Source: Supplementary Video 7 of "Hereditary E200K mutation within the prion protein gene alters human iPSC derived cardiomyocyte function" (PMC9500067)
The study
The authors differentiate cardiomyocyte cultures from human induced pluripotent stem cells (iPSCs) of control donors, an asymptomatic PRNP E200K carrier and a Down Syndrome donor, and from CRISPR-Cas9 engineered lines with zero, one or two lysine alleles at codon 200 on the same background. They compare electrical activity, cell health and mitochondrial function.

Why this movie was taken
It is part of the basic visual description of the cultures. It is a single-panel brightfield recording on an inverted microscope with a colour camera; no fluorescent marker is used, so colours and dark or bright areas are not reporters. By file order it is most likely the carrier-donor background culture with one lysine allele (200 E/K); the paper's file numbering is inconsistent, and it could instead be the Down Syndrome culture. Culture age, frame interval and scale are not given for this movie.

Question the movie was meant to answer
Does this culture show spontaneous movement, and if so where, how strongly and how regularly?

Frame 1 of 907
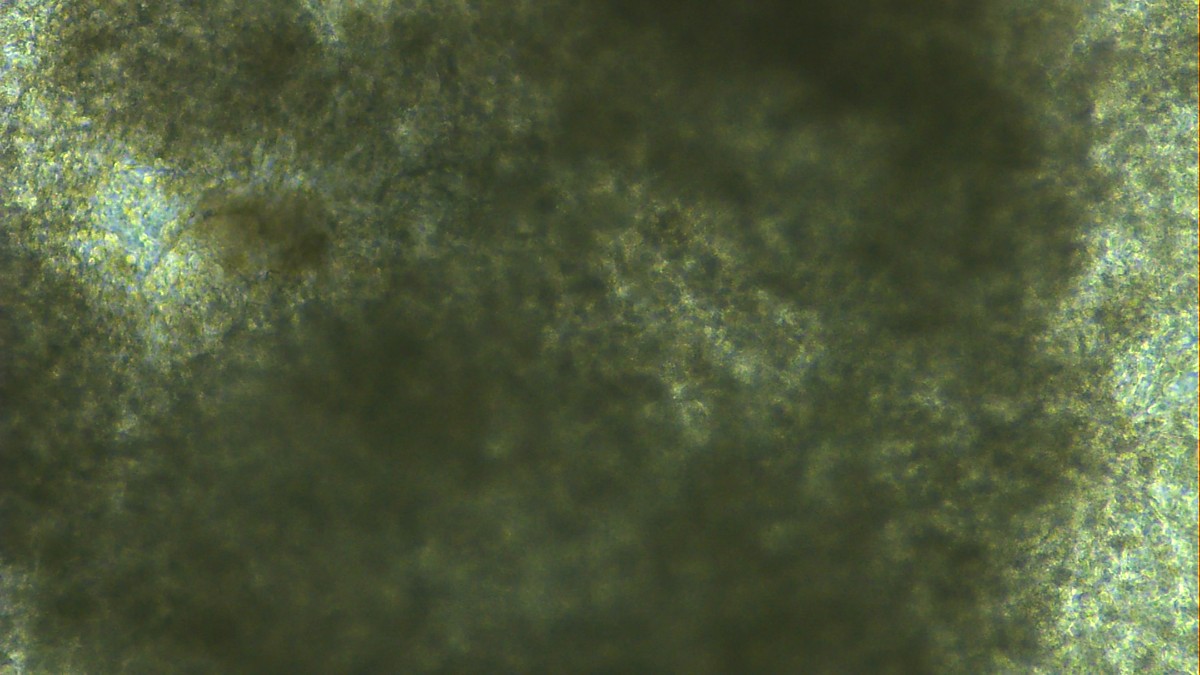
The iPSC-derived cells have built a thick, multilayered tissue: across most of the field they are piled so deep that little light passes, while thinner sheets at the margins and one small gap transmit enough to show tightly packed granular cells and a few fine strands, possibly elongated cells or matrix. A compact, denser clump sits beside that gap. Brightfield cannot tell cardiomyocytes from the stromal cells that usually accompany them in such differentiations, and darkness here reports thickness, not cell death or identity.

In cardiomyocyte cultures generally, pacemaker-like cells depolarise spontaneously, gap junctions pass the action potential to neighbours, and calcium entering through L-type channels triggers further release from the sarcoplasmic reticulum. Calcium binding to troponin lets myosin pull on actin; calcium reuptake, driven by mitochondrial ATP, allows relaxation. A well-coupled sheet therefore twitches as a unit, whereas poor coupling or intervening non-muscle cells leave isolated or unsynchronised patches.

The recording asks whether this culture, probably the one-lysine E200K carrier line, beats by itself, and where, how strongly and how regularly. A single frame cannot show whether the tissue is contracted, relaxed or quiescent. The thin margins and the gap's edge should reveal displacement best, though they may simply be pulled by muscle elsewhere.

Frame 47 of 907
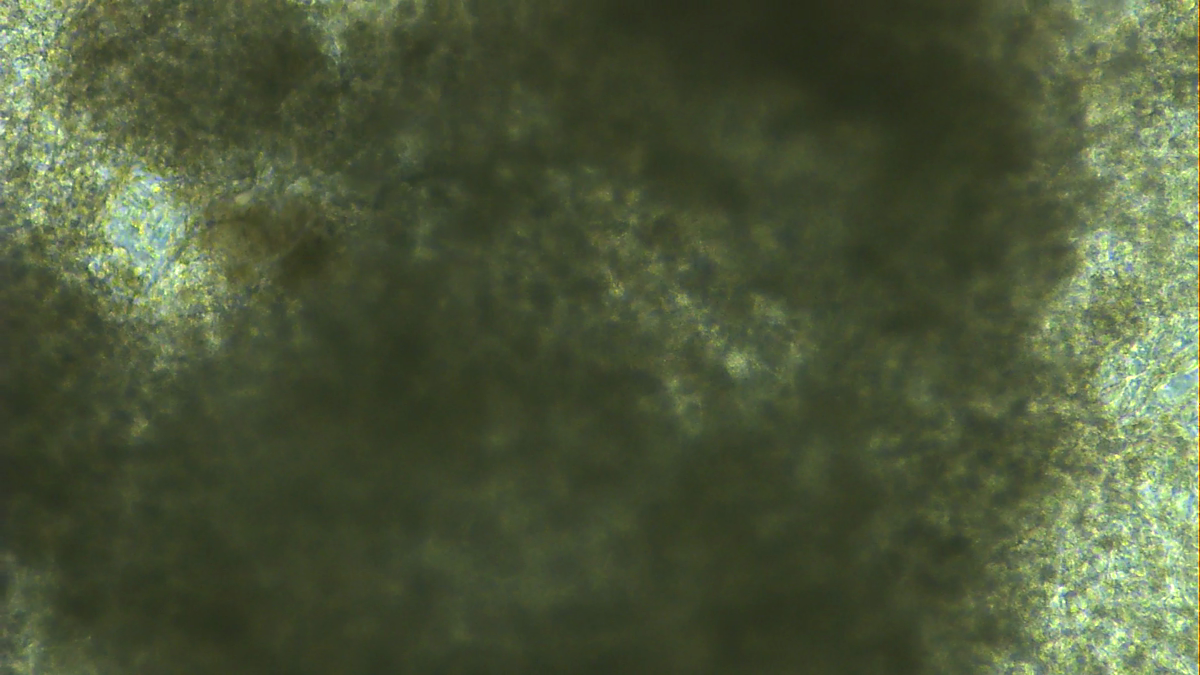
The culture beats by itself, and the thick tissue mass is probably the muscle driving it. Both flanks are drawn inward: the thin margin beside the mass moves toward its centre, while the small gap on the opposite side and its neighbouring clump are pulled the other way. Such opposed motion means the tissue is shortening, not that the dish is drifting. The mass also darkens and loses fine detail, probably because it thickens and lifts out of focus.

A first contraction peaks near frame 17, the tissue eases back over roughly ten frames and rests, and by frame 47 it has pulled in again, mostly within about four frames. Frame 1 therefore shows the relaxed state. Fast shortening and slower release fit rapid calcium release followed by slower reuptake and detachment of myosin from actin.

The whole field moves almost together, suggesting good electrical coupling, although the thin margins may be towed passively. Two beats, about 30–35 frames apart, cannot establish regularity.

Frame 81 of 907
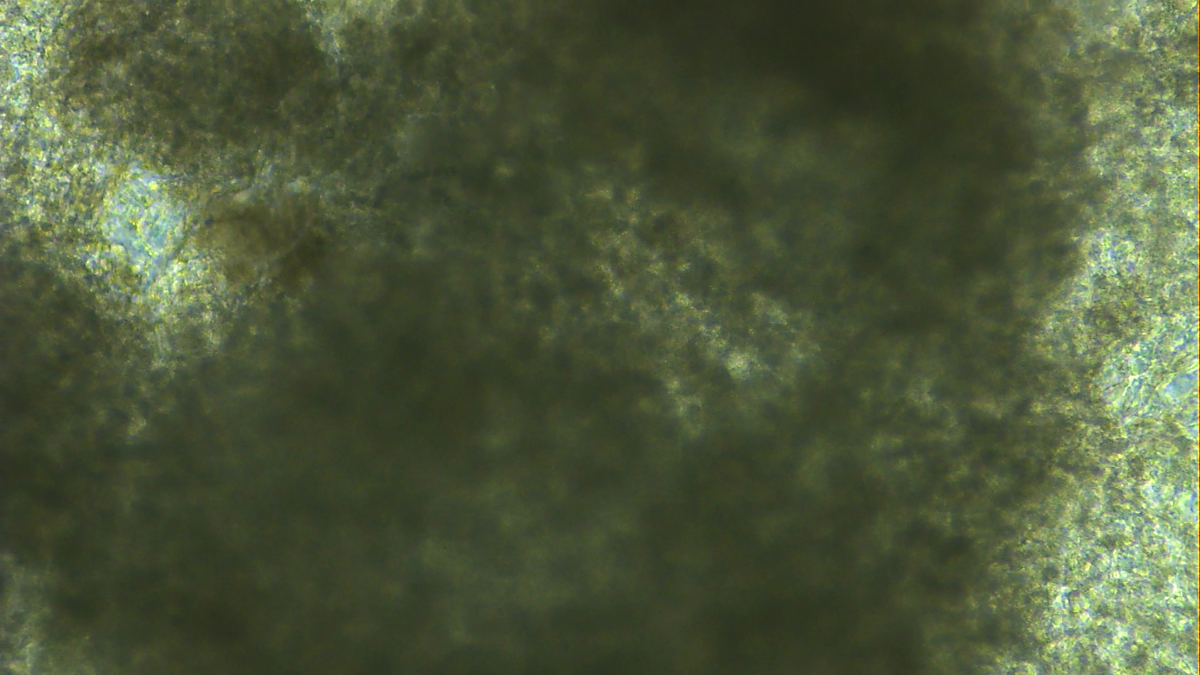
The muscle completes its second beat, relaxes fully, rests and begins a third. After frame 47 the thin margin is drawn further inward and shortening peaks near frame 50, so by 53 the margin is already easing outward. It has recovered about three-quarters of its path by 58 and nearly all of it by 64, and holds still through 75. By frame 81 it is about halfway into the next contraction, a slightly earlier phase than at 47.

The still interval suggests that calcium is cleared and crossbridges release well before the next action potential, with no visible residual tension. Contractions recur about every 34–35 frames with similar reach, which favours a steady pacemaker within the culture, though three beats are few. On the opposite flank, the gap and clump are also about halfway in at 81, so both flanks shorten together to within about a frame. Release is less uniform: at 58 the gap, clump and mass keep roughly a third or more of their displacement, against a quarter at the thin margin. Thick tissue may hold tension longer or recoil more slowly; displacement alone cannot separate these.

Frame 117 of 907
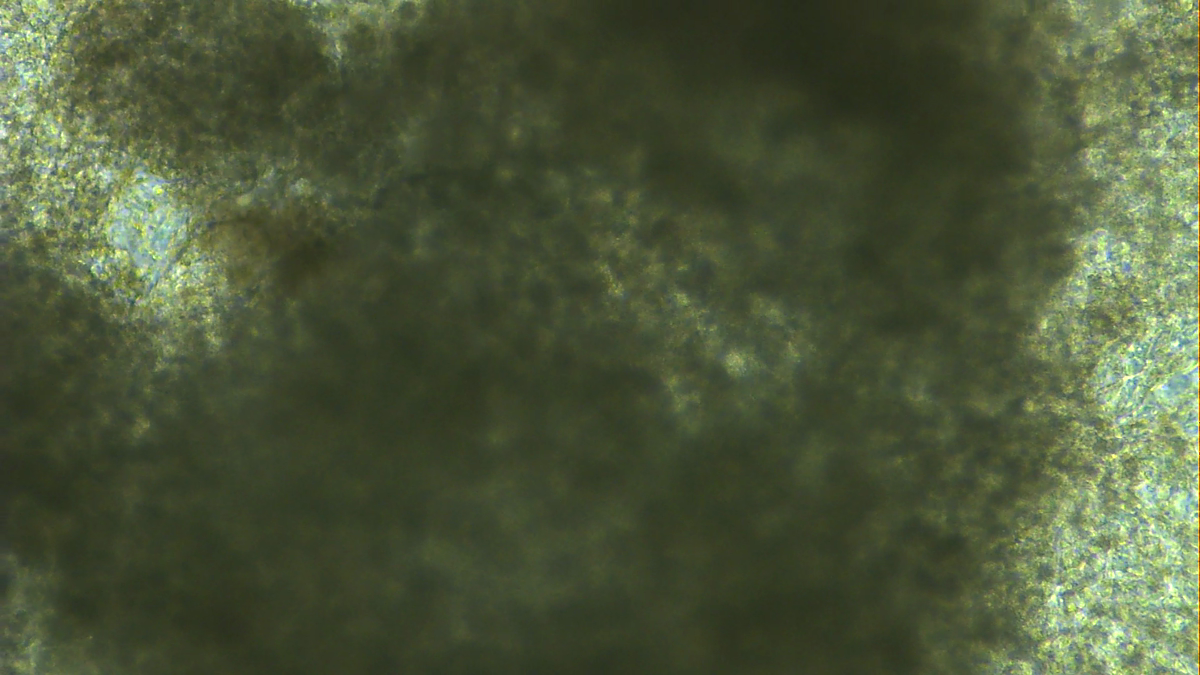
The muscle completes its third beat, relaxes and is well into a fourth. The third contraction peaks near frame 84, and at 87 the thin margin is still further inward than at 81. It has recovered about four-fifths of its path by 93 and holds at rest from about 99 to 111. Between 111 and 117 it is drawn in again, to about its frame 87 reach, while the mass loses the fine detail it regained at rest.

The gap and clump move in the opposite direction together with it, at 87 and again at 117, so activation reaches both flanks almost at once. They again let go later than the thin margin, keeping about a third of their displacement at 93 when the margin keeps a fifth.

Four beats spaced about 34–35 frames apart, with similar reach, strengthen the case for one dominant pacemaker and near-uniform capture. In cardiomyocytes, a pause like this is set by slow diastolic depolarisation, with calcium already cleared; here that is inferred. Later irregularity cannot be excluded.

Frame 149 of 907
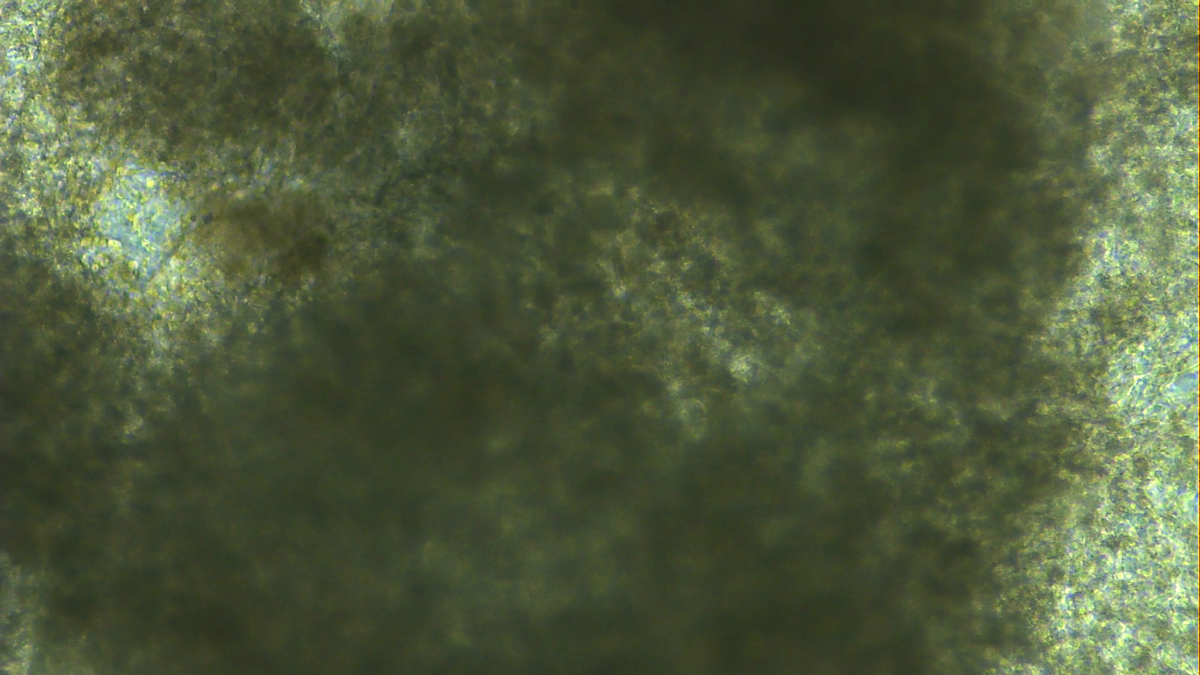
The muscle finishes its fourth contraction, relaxes, rests and begins a fifth at the end of this interval. Shortening peaks near frame 119, and by 122 the thin margin is already easing outward. It has recovered most of its path by 128 and is at rest from about 133. The gap and clump on the opposite flank follow a little later, still keeping about a third of their displacement at 128 against a sixth at the margin, and the thick tissue regains granular detail as it presumably flattens back toward focus.

The margin holds still through 147. By 149 both flanks have moved about a quarter to a third of their path inward, so the fifth contraction has begun on time, about 34 frames after the fourth started. Recovery again takes about ten frames and returns the margin to a similar resting position, suggesting complete relaxation without accumulating tension. Calcium reuptake and crossbridge detachment probably set that recovery, but movement alone cannot separate them from the tissue's elastic recoil.

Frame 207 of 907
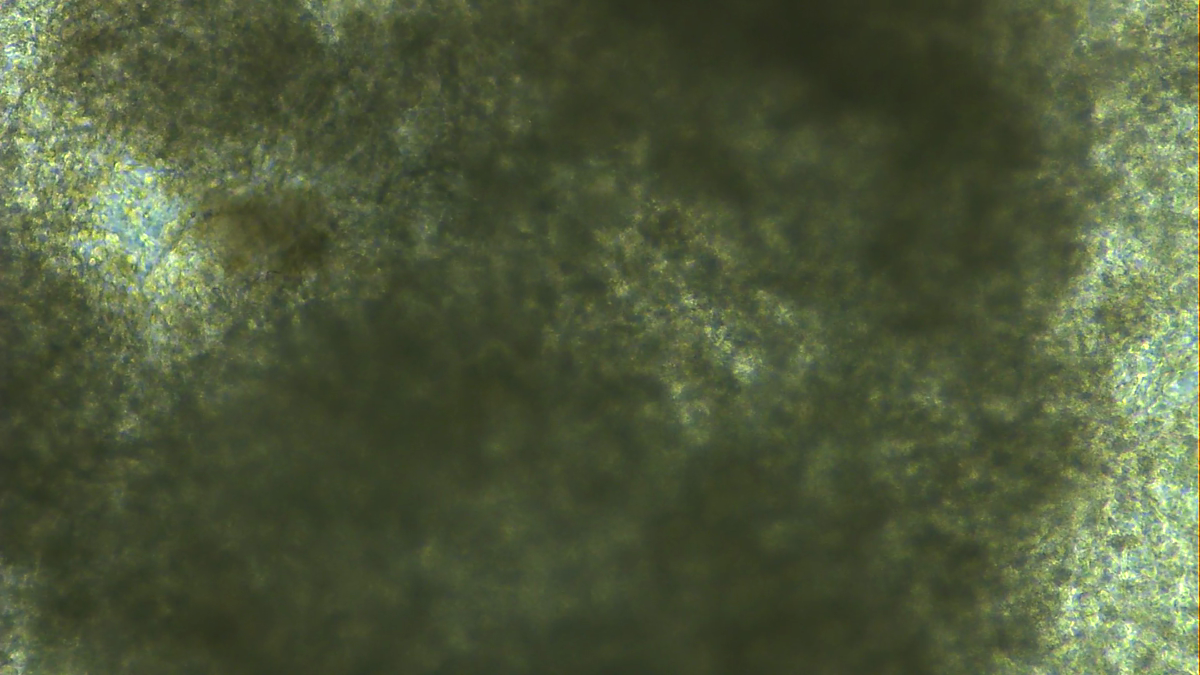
The muscle contracts twice and relaxes completely each time, keeping its earlier pace. The contraction that was starting at frame 149 peaks near 153–154 and is over by about 162. The thin margin rests from 173 to 181, is drawn in again from about 183 and is furthest in near 188. It has recovered more than half its path by 194, is near rest by 199 and stays there through 207. These fifth and sixth beats follow their predecessors by 34 and 34–35 frames, which favours continued control by one pacemaker.

At 186 the gap and clump have covered about as much of their path as the opposite margin, so shortening starts on both flanks together. Release does not: at 194 they keep about two-thirds of their displacement when the margin keeps two-fifths, and at 199 they are still about a fifth displaced with the margin essentially home. Fine detail in the mass is also still poor at 194, so the thick tissue as a whole appears to relax or recoil after its thin edge, as layered, viscoelastic tissue could.

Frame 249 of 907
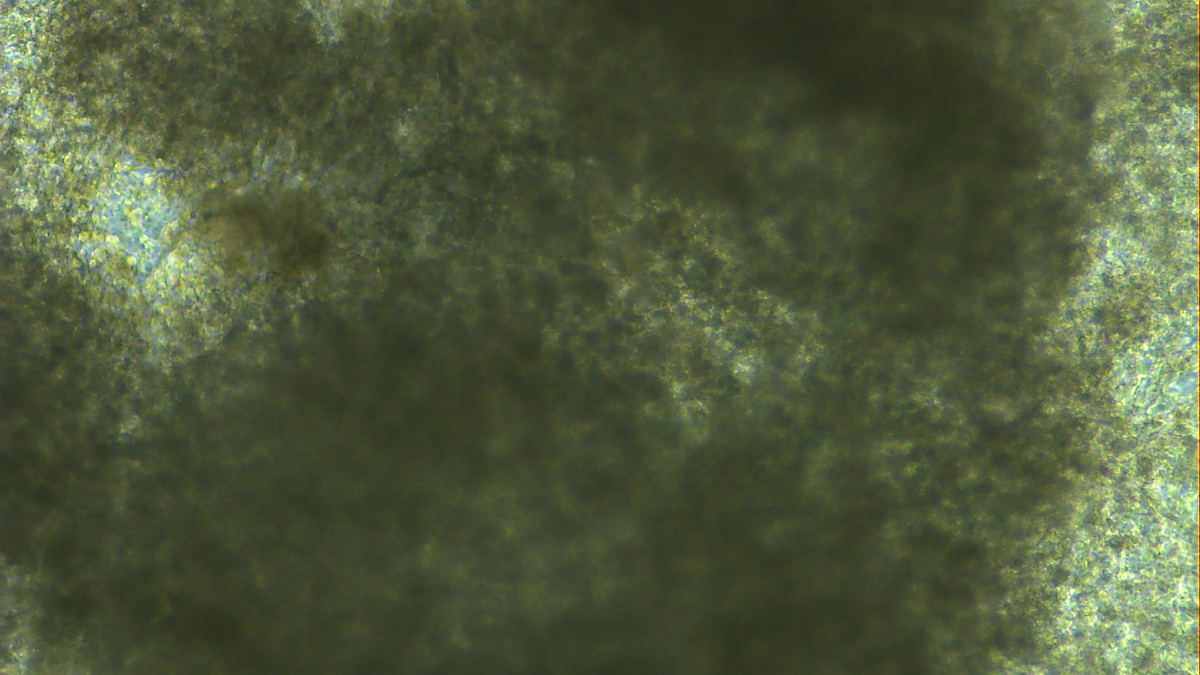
The muscle contracts early and then returns to a full diastole. This seventh beat peaks near frame 219–220, about 31–32 frames after the sixth, where earlier intervals were 34–35. The thin margin is just starting inward at 214, drawn well in at 221, three-quarters home by 228 and still from 235 to 247. The gap and clump join, and reach is undiminished, so the whole visible tissue was captured. At 249 both flanks have just begun to move again, about 35 frames later, so no compensatory pause follows and the early beat has reset the rhythm. The pacemaker may have reached threshold sooner, or a second site may have fired first; frames lost from the recording during rest cannot be excluded. Beat-to-beat variability is normal in human stem-cell-derived cardiomyocytes (PMC6773847).

Deep recovery outlasts edge recovery: the mass is still blurred at 228, and its contrast and dark strands keep returning until 247. Probably the piled layers flatten slowly after crossbridges release, through viscoelastic creep; lingering weak tension is an alternative that brightfield cannot exclude.

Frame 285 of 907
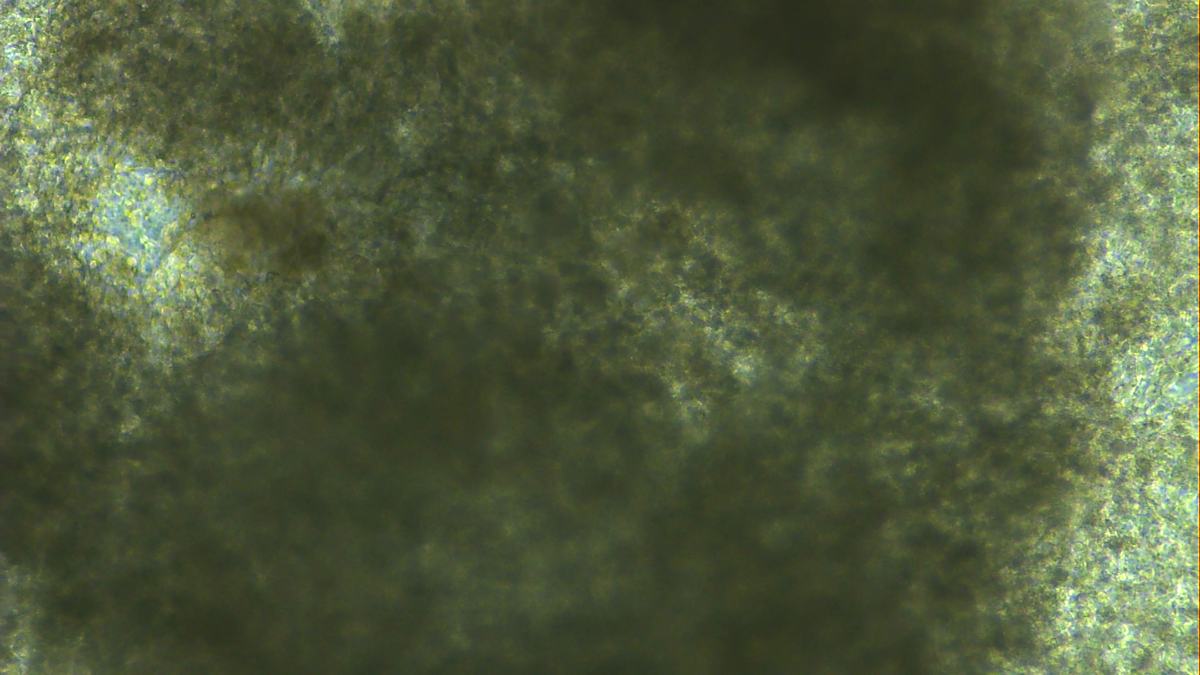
The muscle completes the contraction that was starting at frame 249, its eighth beat, relaxes into a long diastole and is just beginning another. The thin margin is pulled strongly inward by 255, close to its peak, has recovered about two-thirds of its path by 261, and is essentially home by 267, where it stays through 283. The gap and clump are drawn the opposite way at 255, so both flanks join this contraction; at 261 they still keep about half of their displacement, again releasing after the margin.

The beat follows the early seventh by the usual 34–35 frames. The early beat therefore shifted the rhythm without changing its rate, as a reset pacemaker would. At 285 both flanks have moved slightly inward, so the ninth contraction is starting on the same cycle.

The mass is still blurred at 261, somewhat soft at 267 and regains much of its granular detail by about 273, again after its edge has returned. This repeat supports slow settling of the piled layers, though lingering weak tension remains possible.

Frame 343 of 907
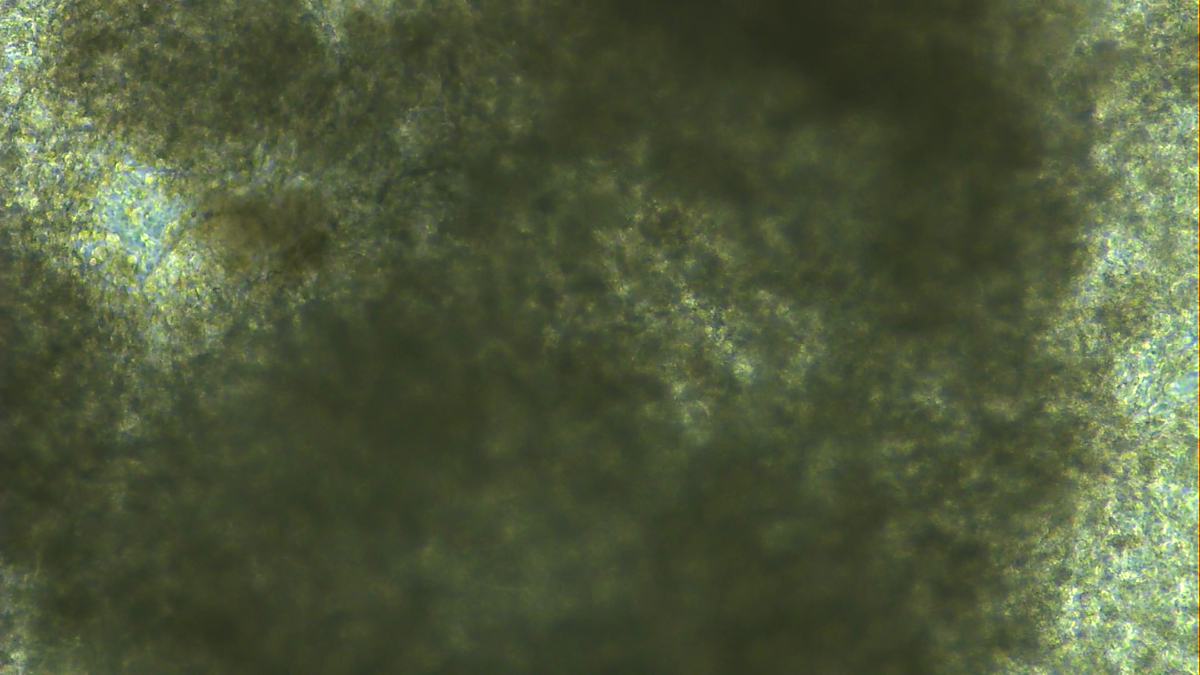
The muscle contracts twice and relaxes fully each time, keeping its rhythm. The contraction that was starting at frame 285 peaks near 290. The thin margin rests from frame 309 to 317, is about two-thirds of the way inward at 322 and furthest in near 325. It is still about half drawn in at 330, nearly home by 335 and at rest by 339–343. These ninth and tenth beats come about 35–36 and 35 frames after their predecessors. Reach looks similar to earlier beats, with no visible fatigue.

At 322 the gap and clump are also about two-thirds of the way in, so both flanks shorten together. In hiPSC-cardiomyocyte sheets, contraction can start mechanically at several sites even when excitation spreads from one (PMC7511828), so this simultaneity does not locate the pacemaker. The gap and clump again release late, keeping nearly three-quarters of their displacement at 330.

The mass is still soft at 335 and regains its detail over the next several frames, again consistent with slow settling of the piled layers.

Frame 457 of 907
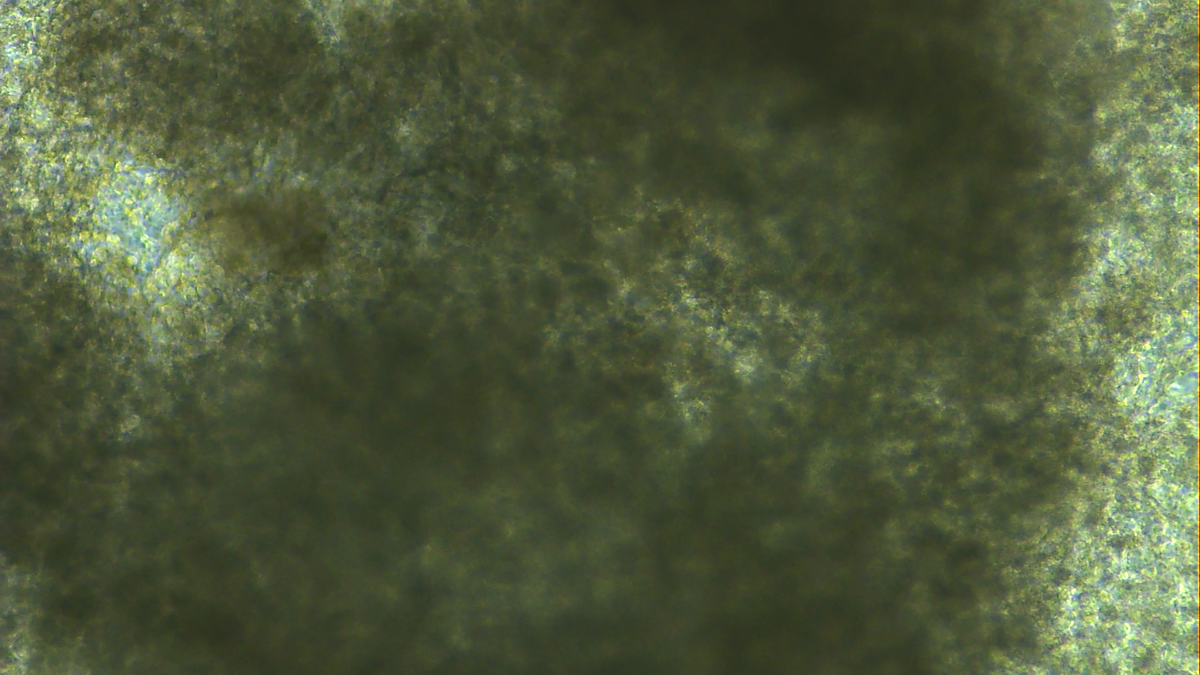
The muscle contracts three times here and relaxes fully after each. The eleventh beat peaks near frame 357–358, about 33 frames after the tenth and so one or two frames early; the twelfth near 392 and the thirteenth near 427 follow at 35 frames each. The interval thus averages 34 frames only because one cycle is short, which is a small fluctuation of an otherwise steady pacemaker. Either slightly faster diastolic depolarisation or a brief shift of the leading site could produce it.

In the thirteenth beat the thin margin is about one-third inward at 423, fully in at 427, still mostly in at 431, three-quarters home by 436 and near rest from about 440. Shortening is again faster than release. The gap and clump are equally one-third inward at 423, so both flanks start together, and they lag only in release, keeping almost nine-tenths of their displacement at 431.

Reach is similar to earlier beats, giving no sign of failing force. The mass regains most of its detail by about 444–449, again after its edge. At 457 the next contraction is just beginning.

